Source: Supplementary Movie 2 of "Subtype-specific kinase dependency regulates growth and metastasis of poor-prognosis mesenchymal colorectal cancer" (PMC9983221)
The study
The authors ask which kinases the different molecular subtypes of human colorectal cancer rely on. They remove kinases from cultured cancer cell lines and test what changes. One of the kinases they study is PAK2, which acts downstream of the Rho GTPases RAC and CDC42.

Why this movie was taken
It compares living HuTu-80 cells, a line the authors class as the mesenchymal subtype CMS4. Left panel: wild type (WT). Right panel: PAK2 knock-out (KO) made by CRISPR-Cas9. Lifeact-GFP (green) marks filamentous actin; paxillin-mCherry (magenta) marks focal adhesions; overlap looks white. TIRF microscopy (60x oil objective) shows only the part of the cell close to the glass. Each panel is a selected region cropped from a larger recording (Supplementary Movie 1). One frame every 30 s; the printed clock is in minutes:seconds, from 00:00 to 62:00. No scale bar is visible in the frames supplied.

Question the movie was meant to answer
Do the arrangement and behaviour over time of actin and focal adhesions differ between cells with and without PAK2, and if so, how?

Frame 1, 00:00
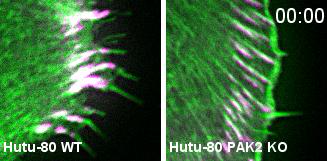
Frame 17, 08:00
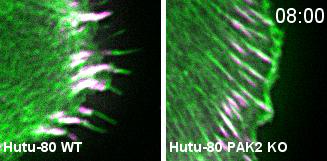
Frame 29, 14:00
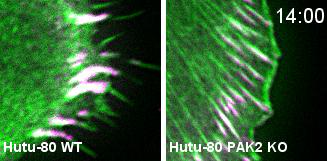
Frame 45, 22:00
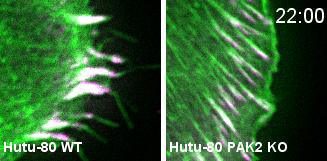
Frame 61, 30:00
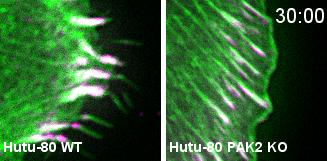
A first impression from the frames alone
In-line adhesions join into one long adhesion, and its outermost part began as an actin-poor paxillin spot. Seen: two separate paxillin segments lie end to end until about 05:00 and are continuous by about 08:00. A small spot just outside them is strongly paxillin-rich and actin-poor at 07:00, and by 12:00-14:00 it forms the bent outer end of the same adhesion. The notes describe spike-borne contacts higher up but not this assembly. Inference: part of the adhesion's outward lengthening comes from annexing a separate integrin cluster, not only from adding adaptors at one end. The spot may have engaged the substrate before visible actin was recruited. Resolution limits mean that 'joined' could be close apposition.

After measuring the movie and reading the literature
A filopodium's adhesion slides in and joins another
In one normal cancer cell, a small adhesion formed along an existing actin spike, crept inward and became, for some minutes, the outer end of the larger adhesion behind it.

This is one event in one wild-type HuTu-80 cell. No test here can show that material mixes or that force is involved, and I did not find the event in another cell.

At the cell's lower margin a group of adhesions each continues outward as an actin spike. The first reader saw two in-line adhesions become one and a paxillin spot become its outer end. Both are there. The spot's supposed actin-poor beginning is not.

I used the authors' split-channel copy, where no label covers the region. Between the two segments the paxillin minimum is 0.4-0.5 of the weaker peak until 06:00, then reaches 0.93 at 08:00 and 0.97 at 08:30. The nearby gap outside them stays dark meanwhile, so general blur is unlikely. Clipped peaks could hide a small dip.

The outer spot is first separable at 03:00, brightens about 2.5-fold by 06:30 and creeps inward about eight pixels in ten minutes, far more than the cell's sideways drift. Around 12:00 the adhesion's continuous outer limit jumps to where the spot already lies. That is incorporation of a separate contact, not steady growth at the tip. The farthest paxillin retreats, so 'outward lengthening' holds only for the contiguous part, and by 19:30 that has shrunk back. The join may be only close contact.

Actin comes first here. An actin filopodium crosses the site in all six frames before the spot is separable and is still present at 07:00. The spot looked actin-poor because paxillin was very bright and the distal spike had shortened.

Across the whole cell, six long-lived spots began outside the body. Two joined an adhesion in line, this one and another at frames 86-96; one grew until it met the cell edge, and the rest faded, were cut off or stayed unresolved. Actin was at the site 1-3 minutes earlier in five of six; in the sixth, spike and paxillin arrived almost together. Tracking found no such join in the HuTu-80 knock-out, MDST8 wild type or MDST8 knock-out, but two of these had no candidates, so nothing follows about PAK2.

The source paper says wild-type adhesions connect to filopodia, and its ten-minute stills include this group, but the passages and figures read do not describe joining. Hu and colleagues described filopodial adhesions being built into the cell edge and merging with neighbours; tracking studies treat merging as routine. What remains new is one contact sliding inward without visible lamellipodial overrun. The event is real but ordinary.

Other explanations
A) Paxillin/integrin cluster engages the substrate before actin: about 3% for this spot. Against: the Lifeact ridge is present in 6 of 6 earlier frames and no later actin rise follows. For, elsewhere only: the frame-42 spot, where actin did not clearly come first, though a spike is present when paxillin appears.
B) Passing vesicle: about 4%. Against: followed for more than 20 frames on the filopodium axis, ending in an adhesion.
C) Close apposition without mixing: about 50% even if the main explanation holds; the return of the contiguous limit to x = 65 by frame 40 favours it.
D) Focus change, blur or drift: about 5%. Against: the inner gap fills at 06:30-08:30 while the nearby outer gap stays dark (0.14-0.30 in frames 14-17), and drift is small.
E) Tip growth of the outer adhesion by adding adaptors: about 8%. Against: its contiguous edge stays at x 63-65 until frame 20 and then jumps to the existing spot. Some new paxillin must still fill the gap.

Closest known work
Nearest: PMC4167701 (Hu et al. 2014, opened). Same: an integrin cluster forms on a protruded filopodium, grows in line with it, is built into the cell edge and matures; new clusters at its sides 'eventually merged' with it. Its introduction cites earlier paxillin work in fish fibroblasts and work in keratinocytes, which I did not open. Differs: spreading fibroblasts, an advancing lamellipodium overruns the contact; here the spot slides inward to a standing adhesion without visible overrun. That difference, seen in one event, is all that is left as new.
PMC3136503 (Berginski et al. 2011, opened at merge/split passages). Same: paxillin TIRF, true adhesion merges handled as routine. Differs: no filopodial origin.
PMC2910478 (2010, opened at passages). Same: paxillin, talin and vinculin on stationary filopodia. Differs: melanoma cells, about actin arcs.
PMC6689027, PMC6345628, PMC5651867: abstract openings only.

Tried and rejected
Cannot be run here: material mixing, traction, integrin imaging, replicate cells.
Came out against generality: no in-line join in HuTu-80 KO, MDST8 WT or MDST8 KO. The first two had no spots outside the body to score, and the MDST8 tracker had no known positive, so these are weak negatives, not evidence about PAK2.
Tracker 'merge' labels are unreliable: 4 of 6 outside-body WT tracks were labelled merge, but the picture check supports only 2 as in-line joins; the frame-42 spot merely outgrew the size limit. In KO 10 of 44 new tracks were labelled merge, all inside the cell; the 8 shown did not show a spike-borne join.
First actin-before-birth test (12/12) discarded because its background was 0; replaced by the local-ring version, 5 of 6.
A distance-from-edge actin control failed because the cell mask included the spot; a check's transverse profile replaced it.
No duplicate frames in the WT actin panel (minimum frame difference 16).
My earlier statement that KO kymographs might show the same thing is withdrawn.

